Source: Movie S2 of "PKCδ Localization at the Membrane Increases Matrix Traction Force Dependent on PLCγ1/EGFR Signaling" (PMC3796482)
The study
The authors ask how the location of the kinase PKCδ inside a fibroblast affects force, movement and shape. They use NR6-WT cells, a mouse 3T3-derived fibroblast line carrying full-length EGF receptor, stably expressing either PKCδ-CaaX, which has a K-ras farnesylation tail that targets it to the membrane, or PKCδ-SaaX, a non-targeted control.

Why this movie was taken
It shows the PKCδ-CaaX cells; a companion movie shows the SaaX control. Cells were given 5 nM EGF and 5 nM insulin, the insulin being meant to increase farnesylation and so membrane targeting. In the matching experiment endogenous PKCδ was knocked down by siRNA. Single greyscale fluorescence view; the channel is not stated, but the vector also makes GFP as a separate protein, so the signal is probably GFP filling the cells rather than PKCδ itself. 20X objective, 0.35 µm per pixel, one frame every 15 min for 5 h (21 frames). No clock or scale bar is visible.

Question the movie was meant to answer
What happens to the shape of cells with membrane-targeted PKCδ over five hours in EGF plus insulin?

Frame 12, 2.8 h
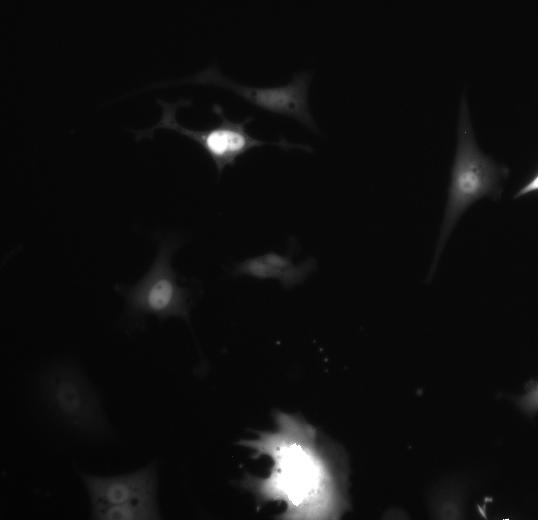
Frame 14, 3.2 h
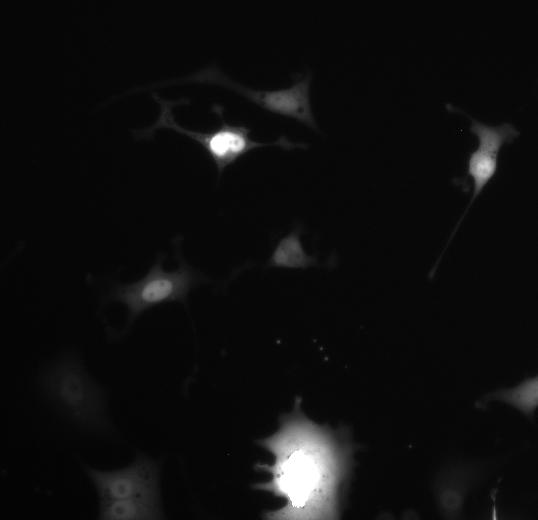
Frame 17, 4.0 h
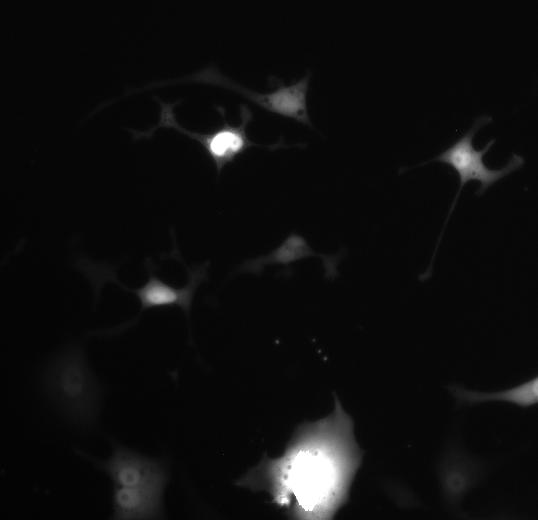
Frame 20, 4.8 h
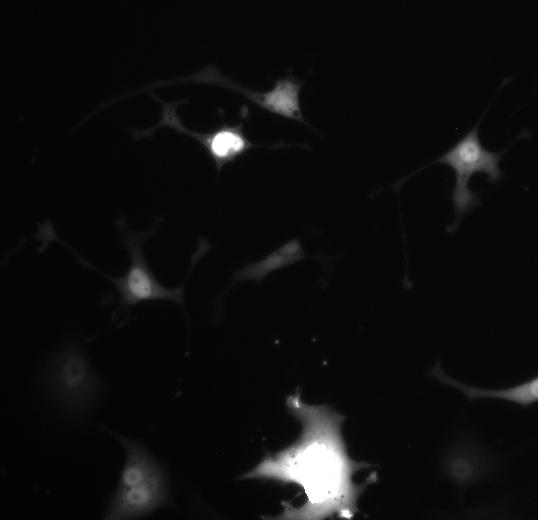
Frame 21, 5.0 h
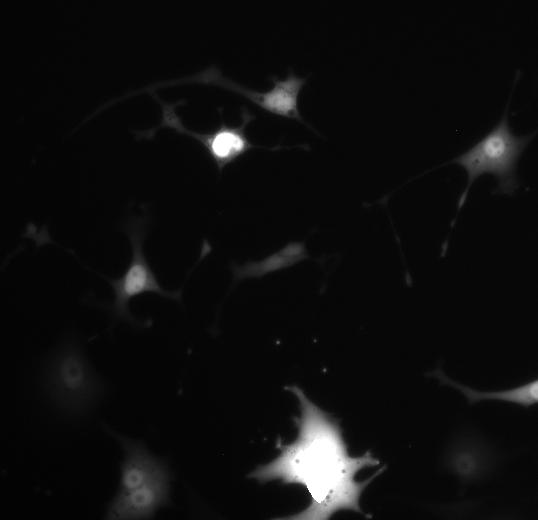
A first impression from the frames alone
The brightest cell's process reaches a row of stationary puncta, which then change: one is lost from its place and another shifts toward the cell. The puncta hold nearly fixed positions for hours. At 4.0 h three still sit in a row. At 4.2 h the tapered tip arrives just short of the row with a bright spot at its end. At 4.5 h the middle punctum is missing, a spot appears nearer the tip, and the punctum closest to the cell has begun moving cellward; it moves farther at 4.8 and 5.0 h, even though the visible process has by then blunted and turned away. The timing suggests that the cell pulls or collects material from the substrate, perhaps through fibres too thin to see. The spot at 4.5 h could be the displaced punctum or material shed by the tip. The notes do not discuss these puncta.

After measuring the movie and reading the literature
Two dots shift as a fibroblast edge nears
Beside one fibroblast, two of eight tracked glowing dots on the dish shifted as its protrusion came near, one of them steadily toward the cell, but dots far from any visible cell also vanished suddenly, so the losses alone do not show that the cell collects them.

Near the brightest cell in Movie S2, small bright dots sit on bare substrate. The first reader saw one vanish and another creep cellward once a tapered process arrived. Those events are real. The inference that the cell collects the dots is only partly supported.

What fails comes first. No thread was found between the moving dot and the cell, though the same measurement picks out a thin cell tail elsewhere. Dots also vanish where no visible cell is near: of eight losses among fifteen followed dots, four happened 16 µm or more from any visible edge. One steady bright dot disappeared in a single 15-minute step. The order is not simply nearest first, because the middle dot went before the nearer one. The first reader's own refutation condition is thus partly met for disappearance.

What stands is movement. After drift correction, two of eight tracked dots shifted by more than two pixels, both in the row facing the process. The middle dot stayed within 0.6 px through frames 8-16, shifted 0.9 µm at 4.0 h and was gone by 4.5 h, when a similar dot lay 11 µm nearer the cell. Its identity with the lost dot is inferred. The other dot then moved 0.8, 1.6 and 4.0 µm in one direction while nearby references moved less than 0.3 µm. The middle dot began to shift while the visible tip was 15 µm away, so thin unseen protrusions or contact between frames are possible causes, untested here.

Events were commoner close to the bright cell: 5 of 24 dot-intervals within 40 px against 4 of 181 farther off. Counting distance to any visible cell weakens this to p=0.07, and to 0.30 or 0.24 at other cut-offs. In the control movie a cell crossing a similar row carries two of five dots about 30 px, in visible contact. That shows cells of this kind can move such dots, and that the mutant kinase is not required; it does not show collection at a distance.

No figure or passage in the paper treats these dots. Migrasomes left by mouse fibroblasts are known to rupture, stay or be engulfed by neighbours, and fibroblast tracks can be erased by other cells. The dots here carry no marker, and their steady brightening while a dim cell fades is unexplained. The likeliest reading is an ordinary one: one cell nudging loosely stuck material, with some dots lost by other means. Uptake is untested.

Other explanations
1. Dots detach and drift, or leave focus, without the cell. For: K, L, M and R vanish 16 µm or more from visible cells, and E and F vanish in one frame without prior shift. Against: D's directed three-frame motion beside still neighbours. About 50% for the losses, 20% for D. Cells with too little GFP to be seen could also act on distant dots; untested.
2. A retraction fibre linking the row to the cell shortens. For: faint beaded column in frame 1. Against: no thread later, C moves while B does not. About 20%.
3. The frame 19 spot was shed by the tip and C detached. For: bright bead at the tip in frame 18, flux 24% below C. Against: similar amplitude, C had begun to shift. About 35% for that spot only.
4. Elastic substrate. Figure 4's live imaging used collagen-coated plastic, and neighbours stay fixed. Under 3%.
5. Stage drift or codec. Drift-corrected references are stable; losses include bright dots (K amplitude 32) while fainter G persists. Under 5% for the shifts; compression does limit the thread test.

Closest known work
Nearest opened: PMC11473597 (passages), a review stating that detached migrasomes rupture, stay in place or are engulfed by neighbouring cells, documented in L929 mouse fibroblasts. Same: dots on the substrate near mouse fibroblasts, some lost. Differs: marked migrasomes with uptake; here neither. Its rupture route could also explain distant losses.
PMC10431708 (passages): fibroblasts deposit membranous tracks, cancer cells on top engulf pieces; migrasomes disappear quickly after forming. Differs: other eraser cell, contact from above.
PMC6689027 (abstract only): filopodia adhere and bear pulling forces through attached beads. PMC12491826 (abstract only): macrophages pull vesicles of zebrafish airinemes.
From memory only: 1970s reports of 3T3 cells moving gold particles; not found in searches 20 and 26, so an unchecked lead.
What is left as new: one unmarked dot moving 4 µm toward one NR6 fibroblast without a visible link; small.

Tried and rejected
Withdrawn from the first version: that losses are confined to the cell's side and run nearest first. 4 of 8 losses were distant, C went before the nearer D, and J dimmed in place. Thread between D and the cell: not found, with a working positive control. C merging into D: rejected by flux. N at the cell's left being dragged inward to a frame 9 bead: not claimed, since the beads there are larger and look like protrusion tips. Refocusing as cause of brightening: not supported by A's steady width, but cause unresolved. Automatic spot tracking gave too many compression and cell-edge detections. Specific to PKCδ-CaaX: not supported, since dots are also displaced in the SaaX movie. The fading round object at (293,373) was not pursued.

